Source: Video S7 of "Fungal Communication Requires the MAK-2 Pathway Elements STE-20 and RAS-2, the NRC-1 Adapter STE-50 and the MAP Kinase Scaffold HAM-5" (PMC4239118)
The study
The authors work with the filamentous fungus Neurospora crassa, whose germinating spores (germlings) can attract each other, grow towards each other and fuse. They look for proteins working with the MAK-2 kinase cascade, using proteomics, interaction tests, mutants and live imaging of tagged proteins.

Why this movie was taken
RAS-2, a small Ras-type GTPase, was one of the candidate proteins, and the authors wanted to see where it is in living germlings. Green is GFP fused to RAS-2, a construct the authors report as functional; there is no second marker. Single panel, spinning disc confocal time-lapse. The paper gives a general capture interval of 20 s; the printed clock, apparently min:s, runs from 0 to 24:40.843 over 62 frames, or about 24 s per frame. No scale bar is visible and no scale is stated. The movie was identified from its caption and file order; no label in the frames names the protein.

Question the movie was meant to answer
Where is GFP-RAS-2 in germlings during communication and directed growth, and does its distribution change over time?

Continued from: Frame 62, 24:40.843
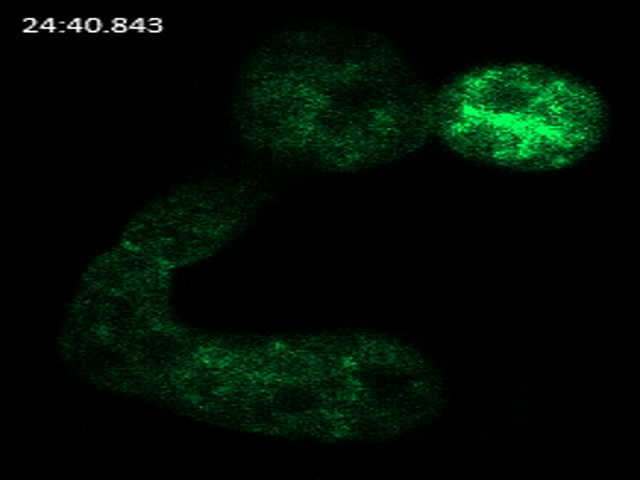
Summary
Neurospora germlings grow toward each other, adhere and prepare the walls between them for fusion. RAS-2, a small GTPase probably anchored to membranes by lipids, outlines both cells from the start and also fills mobile internal bodies that reshape within tens of seconds around dark compartments, probably vacuoles or nuclei. Before contact, neither tip builds a RAS-2 cap. The spore's tube creeps across the gap and the tips meet at one edge by about 04:00. GFP-RAS-2 then gathers there: a small patch at 05:40, a distinct bar by 06:40–07:00, and most of the shared face by 12:40, while that face widens to over one and a half times its first width. The internal bodies disperse around 10:00, and the spore's pool regathers later without any visible change in the bar. By 17:00 the bar has thinned to a plate. From about 18:40 it fades, its middle before its edges, leaving mainly two edge remnants at 24:40. Between 17:40 and 20:40 the cell interiors barely dim, so this loss is not simply bleaching; a late focus shift exaggerates the end. Fusion itself is not shown.

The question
The movie answers the question partly. Distribution clearly changes: GFP-RAS-2 is at the cell periphery and in internal bodies at 00:00 and 02:40, begins to collect at the contact at 05:40, is concentrated there at 14:00 and is largely gone at 24:40. During directed growth, no tip cap is visible. The tube's rim starts about twice as bright as the partner's facing tip and is slightly dimmer by 04:00, but flanks and cytoplasm change too, so this weak reciprocal shift is not good evidence of alternation. In the same study's HAM-5 movie, by contrast, tip signals differ several-fold and swap sides about every five minutes. The pre-contact record here lasts only about four minutes in one pair, too short for a full cycle. With one marker, the internal bodies cannot be identified, the cell supplying the contact is unknown, and neither RAS-2 activity nor pore opening can be read.

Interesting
1. Touching alone may not recruit RAS-2. The bright spore abuts the round germling throughout, yet no lasting bar forms there, so the assembly may need communication between partners. Confidence is moderate, since glare could hide a weak bar. Test: compare chance contacts with communicating pairs, and with contacts in fusion mutants.

2. The contact changes from thick bar to thin plate to edge remnants over about 18 minutes. In the same study's HAM-5 movie the plate at the contact lasts about as long and also splits into two edge spots, and elsewhere HAM-5 stays at the contact until the cytoplasms mix (PMC4238974) while CSR-3 forms an expanding ring around the pore (PMC12561907). RAS-2 may therefore clear as a pore opens in the middle. Confidence is low to moderate, because the middle partly refilled at 22:00, a faint line still crossed at 24:00 and no mixing is seen. Test: take z-stacks with a membrane dye, and put cytoplasmic markers of different colours in the two partners to detect mixing.

3. The germlings' RAS-2 bodies flow, fade and regroup, while the neighbour stays much brighter. Around 10:00 the spore's pool seems to leave the optical slice, whereas the partner's spreads within it. The bodies may be endomembrane stores or overexpressed protein squeezed between organelles; the neighbour may be dormant or unhealthy. Confidence is low. Test: use endogenous expression with vacuole, ER and nuclear markers, a viability dye, and photobleaching of the bodies and contact.

